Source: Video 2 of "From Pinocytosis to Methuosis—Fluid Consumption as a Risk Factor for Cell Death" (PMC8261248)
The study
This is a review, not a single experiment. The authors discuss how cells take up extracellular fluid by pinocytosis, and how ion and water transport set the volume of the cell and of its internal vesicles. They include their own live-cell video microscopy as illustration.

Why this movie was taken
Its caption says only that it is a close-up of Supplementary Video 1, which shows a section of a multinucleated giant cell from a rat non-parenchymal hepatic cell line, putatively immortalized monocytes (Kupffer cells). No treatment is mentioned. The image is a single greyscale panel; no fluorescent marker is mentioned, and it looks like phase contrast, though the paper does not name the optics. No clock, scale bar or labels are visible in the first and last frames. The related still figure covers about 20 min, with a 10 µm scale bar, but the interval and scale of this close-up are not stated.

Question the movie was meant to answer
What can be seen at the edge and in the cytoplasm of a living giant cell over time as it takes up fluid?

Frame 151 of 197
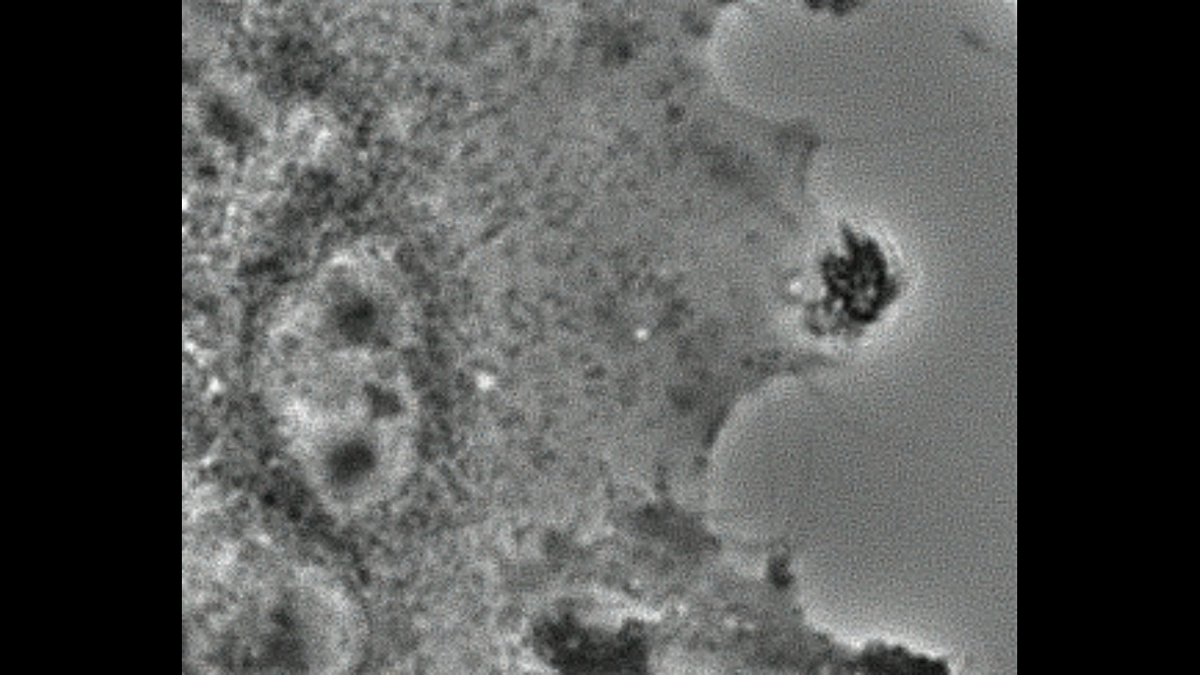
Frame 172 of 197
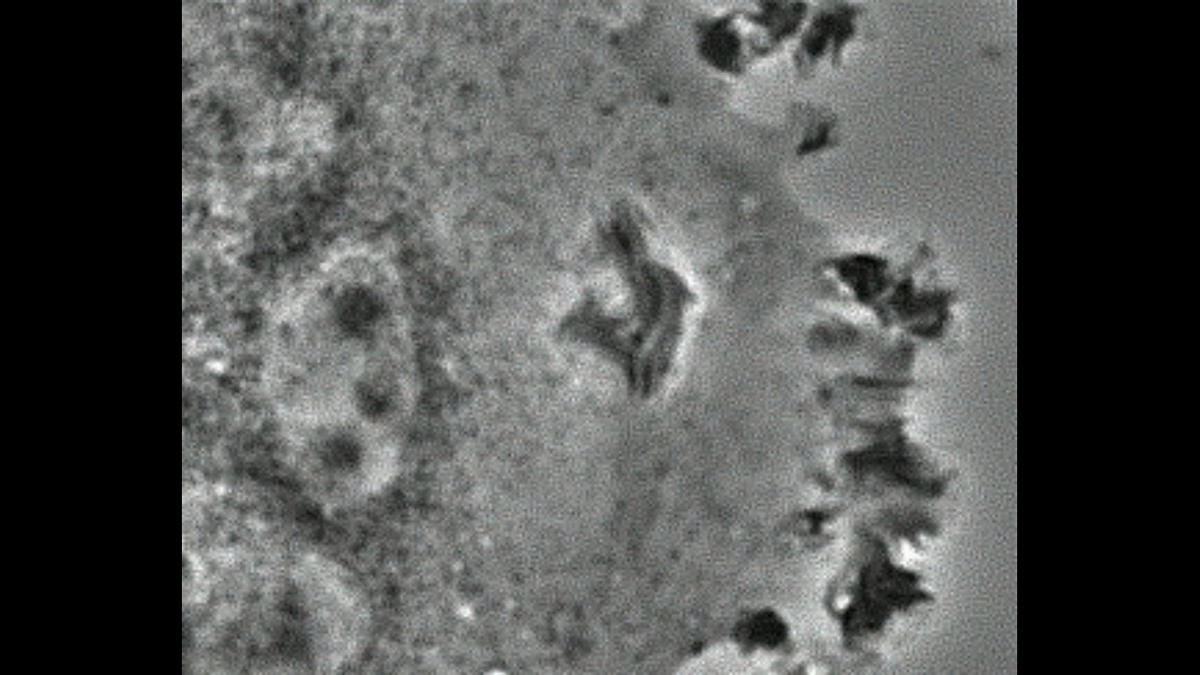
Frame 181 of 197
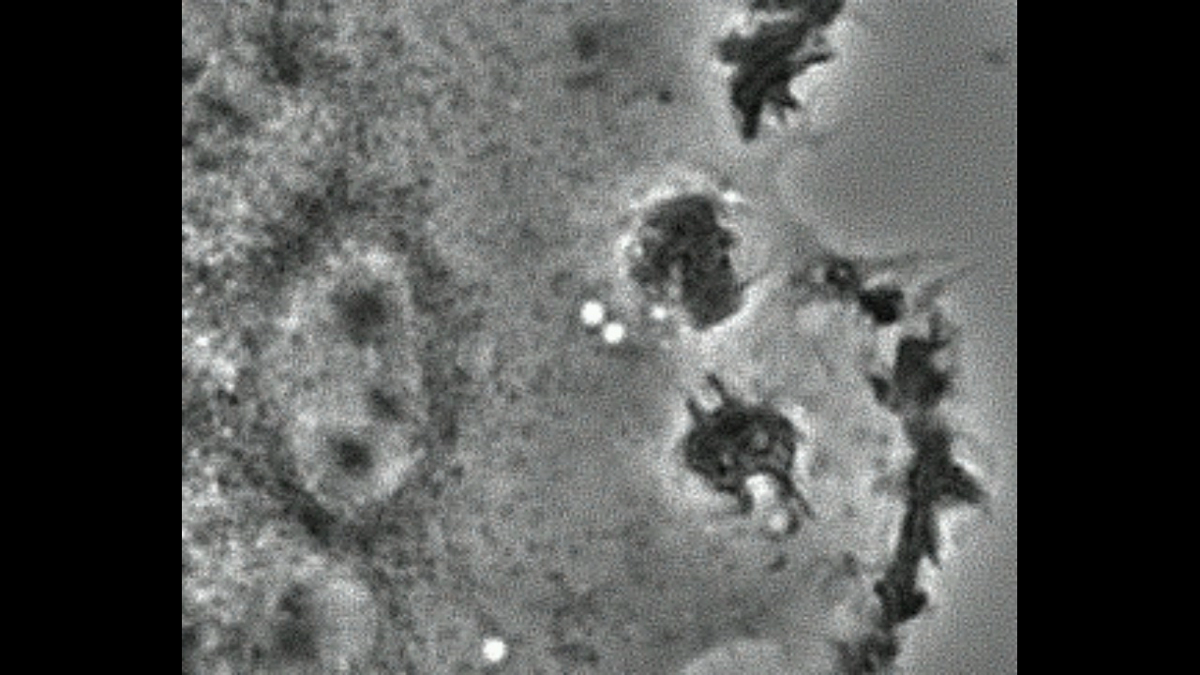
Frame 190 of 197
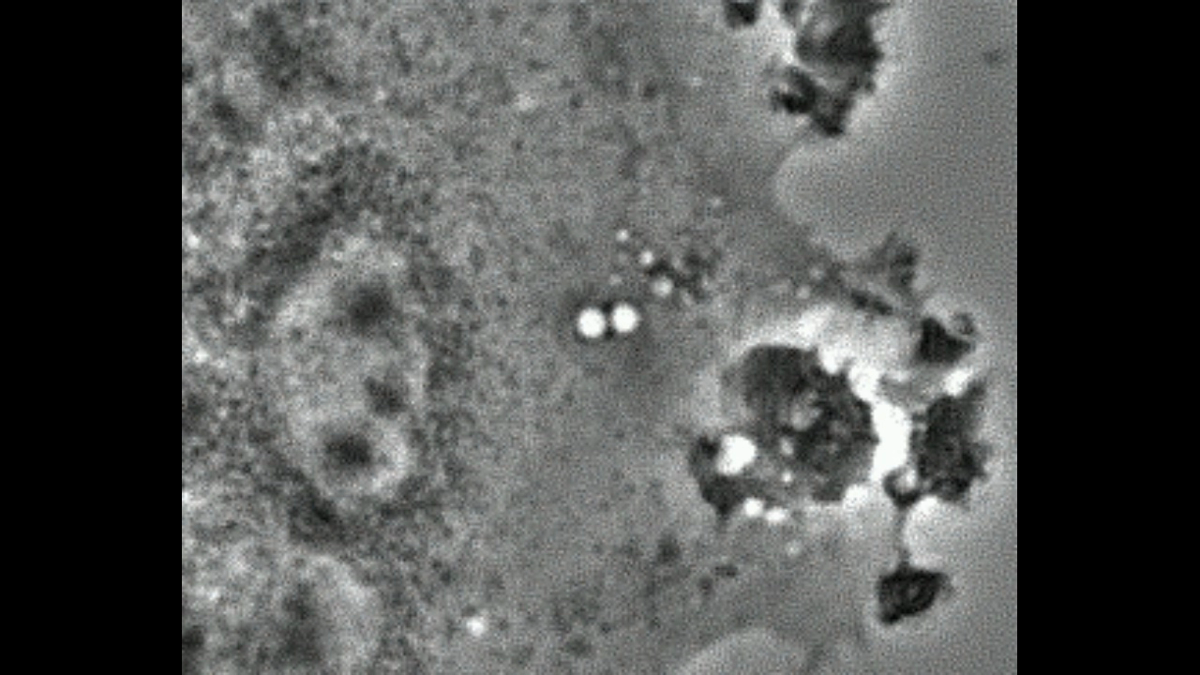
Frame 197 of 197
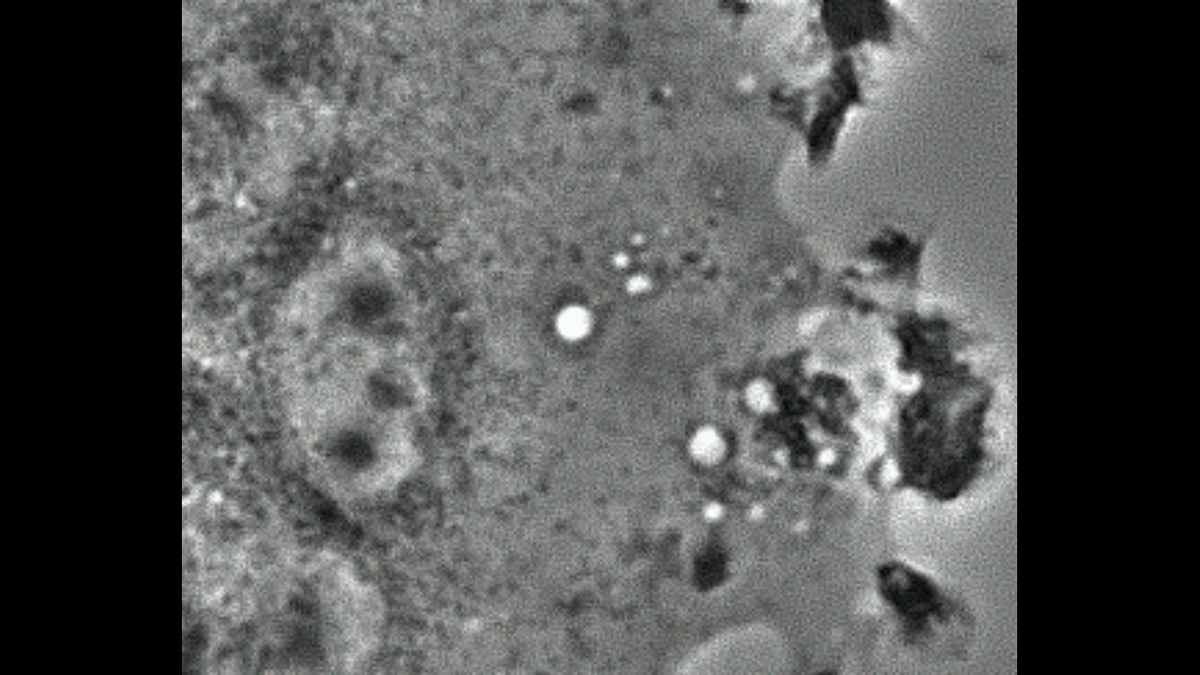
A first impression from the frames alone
A dark, angular patch and persistent ridge behind the advancing edge precede a large dorsal ruffle. A thin, sharp-edged dark patch lies behind the bay at 157. A faint ridge roughly parallel to the margin follows at 163-169 while the edge advances. A small dark fold appears near the ridge's upper end (169) and becomes a broad, layered dorsal ruffle in the next image (172), which yields vacuoles by 181. The ridge could be a stalled actin wave, the rear boundary of the new lamella or an overlapping sheet. It may retain lipids or actin regulators that select the next uptake site. This would link edge advance to the placing of macropinocytosis, but it is one instance.

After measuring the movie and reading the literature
Lines behind refilling bays, not predicting ruffles
In one giant cell, a dark line stays put for minutes behind a bay that the cell edge is refilling, seen clearly twice, but a large fluid-gulping fold rose beside only one of the three clear dark lines found, and 15 other folds were not preceded by such a line.

What cannot be tested comes first: there is no actin, lipid or height channel, no second cell, and only one image a minute. The tests that could be run went against the idea that the line selects the next uptake site.

The reader's sequence is real. The 197 frames hold 44 distinct images. A sharp dark patch appears beside the bay in image 34. A dark line then stays within 0.3 um through images 35-39 while its contrast fades from -33 to -18 grey levels, far outside the null. The margin moves on, by eye roughly 10 um (automatic measurement failed). Cytoplasm ahead of the line becomes smoother. A small fold near the line's upper end in image 37 becomes a broad ruffle in 38 and yields vacuoles. But the fold lies about 1.8 um ahead of where the line was, and a second ruffle rises 5-6 um ahead.

Video 1 shows the same whole cell for 195 distinct images. On the opposite side, another bay refills with a line behind it: position steady at x 171-177 in images 79-88, contrast peaking at -34 and fading to -8.5, a smoother sheet ahead, no ruffle on the line. A third line, possibly of another kind, fades without a ruffle on it. So a ruffle rose beside 1 of 3 clear lines, the finding itself. A weak fourth line, at 148-153, had a fold nearby four minutes after it vanished. Of 15 other dorsal ruffles, none began where the line score exceeded the controls' 95th percentile; most began as a small dark spot on plain cytoplasm. That detector has limits: the claimed ruffle's own site also scores within controls, and three minutes before onset the events lean upwards (p = 0.09).

The repeat at a second bay favours an ordinary reading: the line is the rear border of a freshly laid, organelle-poor sheet. Seen are its stillness, its fading and the texture step. Untested are its composition, why it stops, and any memory it might hold. Stalled, phase-dark actin fronts near cell edges are already described in fibroblasts (PMC5481797), and phase-dark ruffle fronts match actin (PMC4289068). What remains is a description, in one giant cell, of such borders behind two refilling bays. The source text read and Figs 1-3 do not mention it. The line searches were incomplete, so lines may be more numerous than counted; whether they raise the local chance of a ruffle stays open and unsupported.

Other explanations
1. Stalled actin wave that selects the uptake site (about 8%). For: still, fading band; fold starts near its upper end; stalled phase-dark fronts are known in circular dorsal ruffles. Against: fold 1.8 um and second ruffle 5-6 um off the line; 2 of 2 other clear lines without a ruffle on them; 0 of 15 other onsets on lines. A stalled wave that selects nothing is not excluded and overlaps with the favoured reading.

2. Overlapping or folded-back sheet, or the base of a spent ruffle (about 15% as the line's identity). For: straight patch edges. Against: the repeat at another bay shows a border and no free flap. Needs 3D.

3. Focus, halo or compression artefact (about 3%). For: dark rims border bays, and halos from marginal ruffles change the profile. Against: lasts 5 distinct images, local, far outside the null. Video 1 is the same recording and excludes only compression of the close-up.

4. The line as a flat early stage of the same ruffle (about 7%). For: continuity near the upper end. Against: the lower part persists separately in images 38-39; usual precursors are spots.

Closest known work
Nearest: PMC5481797 (passages read), circular dorsal ruffles as bistable actin fronts, dark in phase contrast, some pinned or stalled near the cell edge. Same: long-lived, dark, stationary front. Differs: fibroblasts; pinned ruffles fail at efficient uptake; not tied to bay refilling. Left as new: only the description of such lines behind refilling bays in one giant cell.

PMC4289068 (passages): phase minima match actin maxima; circular dorsal ruffles start from points, as the spot precursors here.

PMC8042924 (passages): Rac1-driven ruffles lift off from lamellipodia, and collapsed ruffles can be reactivated; closest to the "memory" idea, but optogenetic, RPE1 cells.

PMC7616836 (passages): stalled-wave cup model, Dictyostelium; "stalled" there means the cup itself.

PMC8355319 (passages): macrophage macropinosomes form mostly by collisions of PI3K-rich ruffles.

PMC6705860 (passages): microglial dorsal actin waves travel inward about 2.5 um/min; this line does not travel.

PMC12111861 (passages): actin waves forming membrane domains in phagocytes; context only.

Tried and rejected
First automatic line search: 459 hits, mostly borders of nuclei; its rate is not used.
Repeat with fixed structures suppressed: 380 hits in 159 tracks, recovering both known lines, but among the 28 strongest most were still nuclear borders, bay rims or ruffles. Used only to find the repeat at images 79-88; the other 131 tracks were not viewed, so the count of lines is a lower limit. An earlier attempt returned nothing.
First ruffle detector excluded ruffles with dark pixels one image before; replaced, list then chosen by eye to 15. It does not contain every ruffle.
Line score before ruffles: modest sensitivity. Band centre 0.118 and 0.103 against a control 95th percentile of 0.110-0.115; the finding's own ruffle site only 0.060-0.074. Two other onsets score high within controls (90th-91st percentile), and at 3 min before, events lean upwards (0.052 against 0.042, p = 0.09).
Margin measurement failed.
Weak line at images 148-153: gone by about 153; a dark fold appears nearby at 157-158. Too late and too faint to count either way, but it is the one observation leaning towards the reader.

